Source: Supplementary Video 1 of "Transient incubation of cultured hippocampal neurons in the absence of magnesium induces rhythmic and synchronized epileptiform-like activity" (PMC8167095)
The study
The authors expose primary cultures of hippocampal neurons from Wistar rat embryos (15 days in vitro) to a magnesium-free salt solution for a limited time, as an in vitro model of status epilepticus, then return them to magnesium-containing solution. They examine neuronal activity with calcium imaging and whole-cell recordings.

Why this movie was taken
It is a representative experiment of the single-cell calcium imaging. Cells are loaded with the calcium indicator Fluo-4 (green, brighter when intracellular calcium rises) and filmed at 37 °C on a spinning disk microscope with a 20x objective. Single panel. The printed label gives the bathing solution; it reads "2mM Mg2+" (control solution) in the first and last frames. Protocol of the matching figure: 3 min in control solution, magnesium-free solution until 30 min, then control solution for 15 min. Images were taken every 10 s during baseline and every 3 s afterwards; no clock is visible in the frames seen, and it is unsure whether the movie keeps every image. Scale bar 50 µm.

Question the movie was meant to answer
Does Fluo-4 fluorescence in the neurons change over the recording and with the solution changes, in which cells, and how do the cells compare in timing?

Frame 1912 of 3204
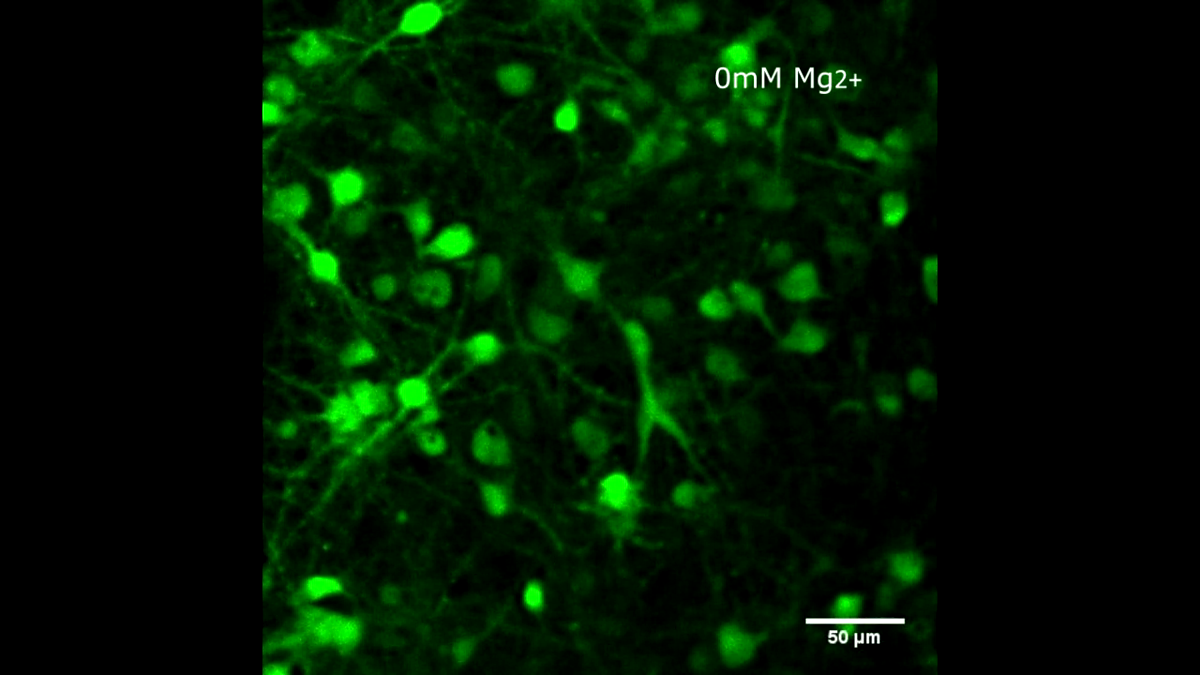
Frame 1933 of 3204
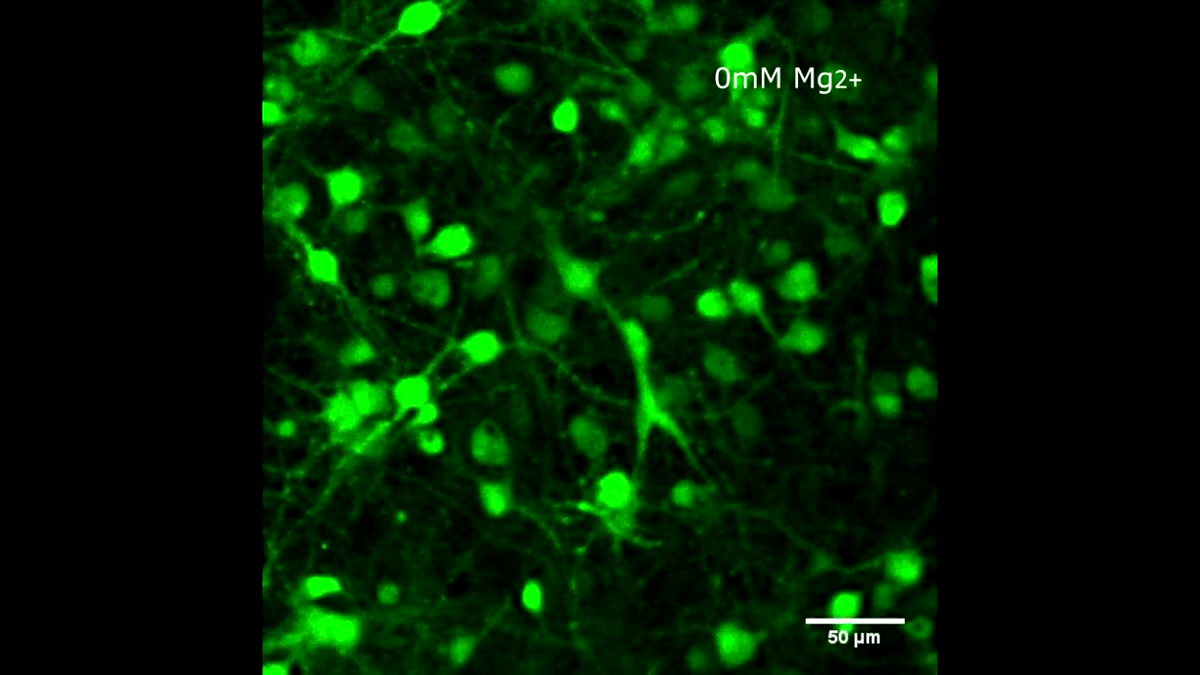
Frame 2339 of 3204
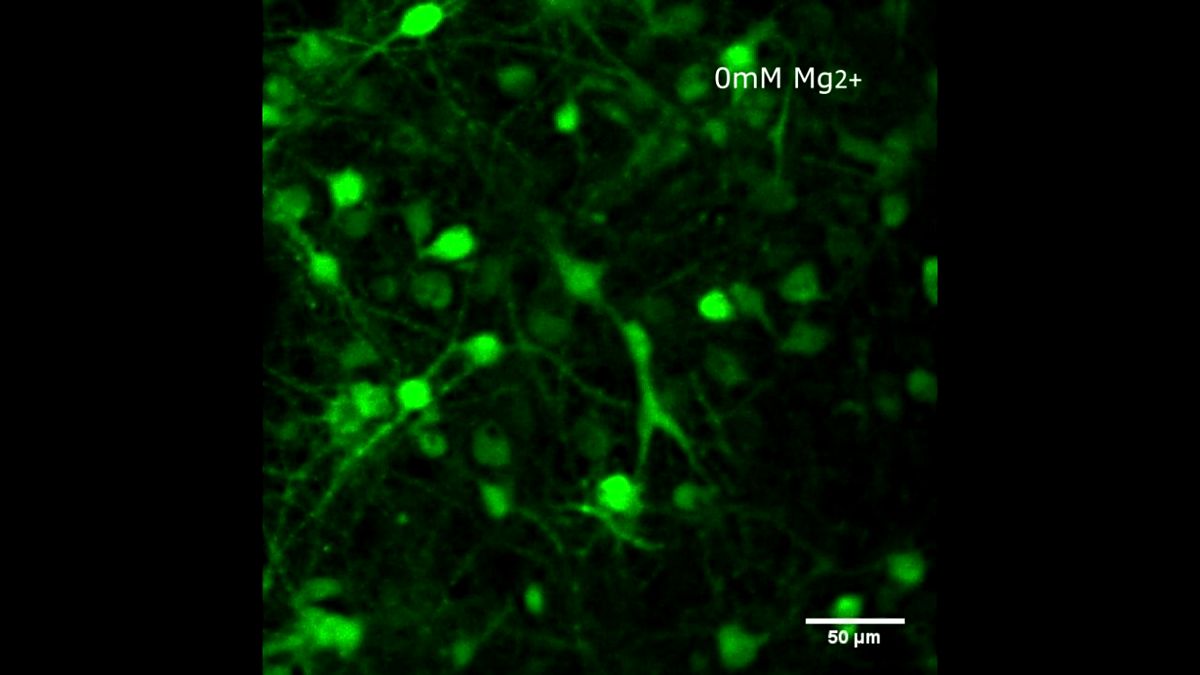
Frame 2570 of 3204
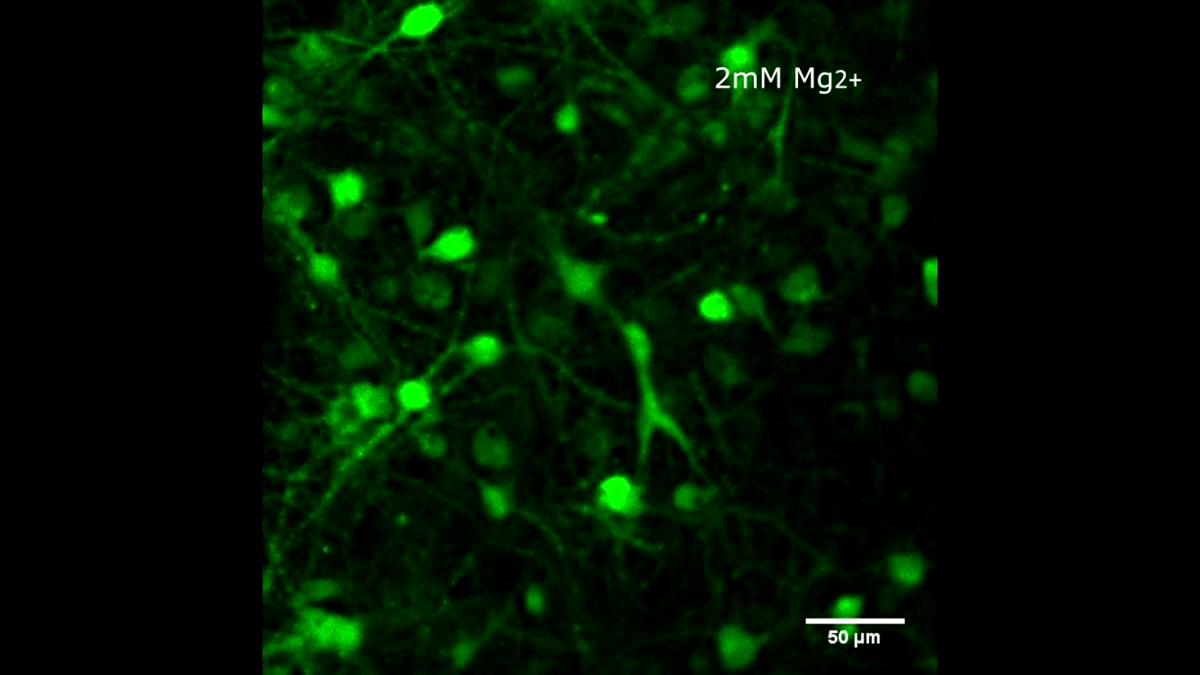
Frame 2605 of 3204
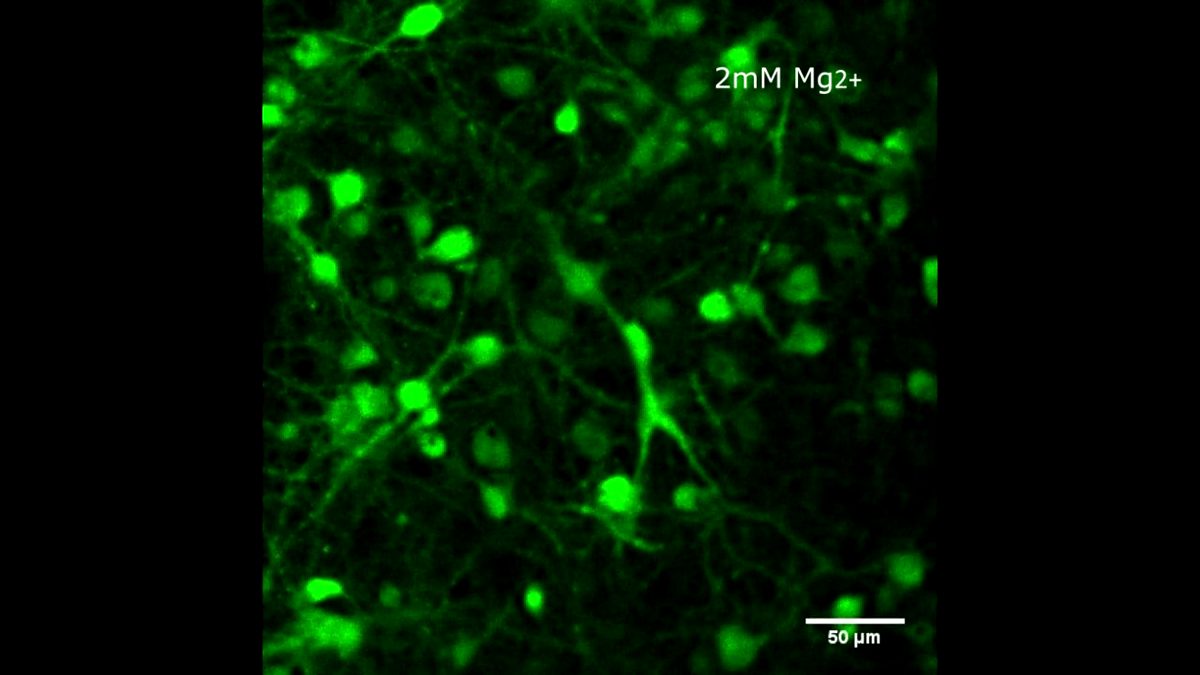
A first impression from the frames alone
Volleys and raised calcium plateau both end at the blackout, well before the printed return to Mg2+. Frames show: after the short volley at 1915 and a near-blackout, volleys stop and most round cells lose the plateau they held for the whole Mg-free period, yet the label reads 0 mM Mg2+ until about 2570. Inference: the stated protocol gives about 858 images (18 baseline, 540 Mg-free, 300 wash). Held equally over 3204 frames, these put Mg2+ return near frame 2083. That is closer to the blackout than to the label change. The flicker after the blackout fits handling of the dish. Mg2+ may therefore have returned at or soon after the blackout. The silence would then be the acute effect of Mg2+, and the volley at 2578 an escape after minutes of wash. If the label is right, the network silenced itself with NMDA receptors unblocked, which also needs explaining.

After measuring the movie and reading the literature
Video label for magnesium's return is probably late
In this one video the nerve cells stop firing together and lose most of their raised calcium just after a near-blackout and sideways jolt, about 650 frames before the printed label says magnesium came back, so the label is probably late, although no timestamp proves it.

The movie carries no clock, so when magnesium really returned cannot be tested directly; a 0-to-0 sham exchange and timestamps are missing. What follows is one movie of one culture.

Neurons kept without magnesium fire in synchronous volleys and hold raised calcium. Here both features end long before the caption says magnesium is back, and that is really in the pixels. Twelve volleys run from frame 433 to 1837. A burst at 1915 meets a near-blackout at 1921, two short bursts follow, and then there is no volley until 2587: 630 frames, five normal intervals. Raised calcium drains over the same stretch in 47 of 55 volley-taking cells, but in only 2 of 18 cells that take no part. At five arbitrary times the same test picks out 0-5 of 55 cells, at the blackout 48, at the caption change 5. Light or focus alone would not choose cells this way.

The cause is inferred. The blackout brings the largest sideways jump in the movie (2.1 pixels); a smaller one precedes the initial response to magnesium removal; the caption change has none. The paper's own traces draw a disturbance and then a fall at magnesium return, and its text reports the fall. On an even clock the blackout falls at 27.7 minutes, near the published bracket ends, and the caption at 36.4. From the blackout, the first event comes after 8.9 minutes and the rate is 0.23 per minute, both inside the published spread.

Several measurements go against this. Using the authors' own numbering of events, the latency from the caption is 2.0 minutes, about the lowest published value. A field-wide 12% dimming step falls at the caption change, though seven others occur away from any exchange. The first caption also precedes the jump, by about 45 frames, and comes with a volley. Volley intervals were lengthening before the blackout (rho 0.73, p=0.011), which leaves room for a network running down by itself; but no interval exceeded 162 frames and amplitudes did not shrink. Events look shorter than published, so minutes are approximate.

I put a late caption at about 78%. The silence would then be magnesium's known suppression of synchronous calcium events, and the later volleys the oscillations that the paper describes. The biology is already in the source paper. What remains is a caution: read by its captions, this movie would wrongly suggest that magnesium's return triggers volleys.

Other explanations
(a) Handling or fluid disturbance without Mg2+ silenced the network, label right: about 9%. For: the big jump; points 1-3 above. Against: the drop lasts over 600 frames, the first exchange caused firing, not silence; in Figs 3A and 4A a 2-to-2 mM sham changes little (one trace each, in Mg2+, so not a true test of this rival).
(b) Self-termination in Mg-free solution (depletion, pump or potassium-current hyperpolarisation): about 6%, raised because intervals lengthened (rho 0.73). Against: interval 162 at most, then 630; amplitude did not decline (rho +0.52, p=0.08); the stop coincides with the movie's largest disturbance.
(c) Frames cut or time uneven, label right: about 4%. Changes the minutes, not the order; event durations hint that the clock is imperfect.
(d) Illumination, focus, drift or bleaching explains the plateau loss: about 3%. Against: 47 of 55 takers but 2 of 18 non-takers. For a small share: whole-field steps of 10-13%, which affect the exact size of the loss.

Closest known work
Nearest: PMC8167095 (source, opened): same experiment; plots the plateau fall on Mg2+ return and the later spontaneous events. What is left as new: only that this movie's label and its events disagree.
PMC3885603 (opened, passages): cortical cultures, few or no calcium oscillations in high Mg2+, more in 0.1 mM. Differs: no wash-back.
PMC6005175 (opened, passages): hippocampal cultures, 3 h low Mg2+, calcium falls partly over 20 min after Mg2+ return at 37 C. Differs: longer exposure, volleys not described there.
PMC5665536 (opened, passages): Mg2+ changes burst structure on electrode arrays; no calcium.
PMC12562483 (opened, passages): Mg-free cortical cultures, transients suppressed by ouabain; no Mg2+ return in the passages read.

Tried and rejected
Corrected from my first draft: 'no slowing trend' (wrong, rho 0.73, p=0.011) and 'nothing at the label' (a uniform 12% step is there), both a check. Rejected as main cause: bleaching or lamp change (2 of 18 non-takers fall below 0.8). Motion was corrected before tracing. Could not be done: reading the cadence from duplicated frames; timestamps; 0-to-0 sham; repeat in another movie. Event duration as a clock conflicts with Fig 5F. Claim that single cells kept firing in the silence dropped, since slow decay confounds most hits. Searches on exchange-induced silence and on self-termination gave no matching title or abstract.

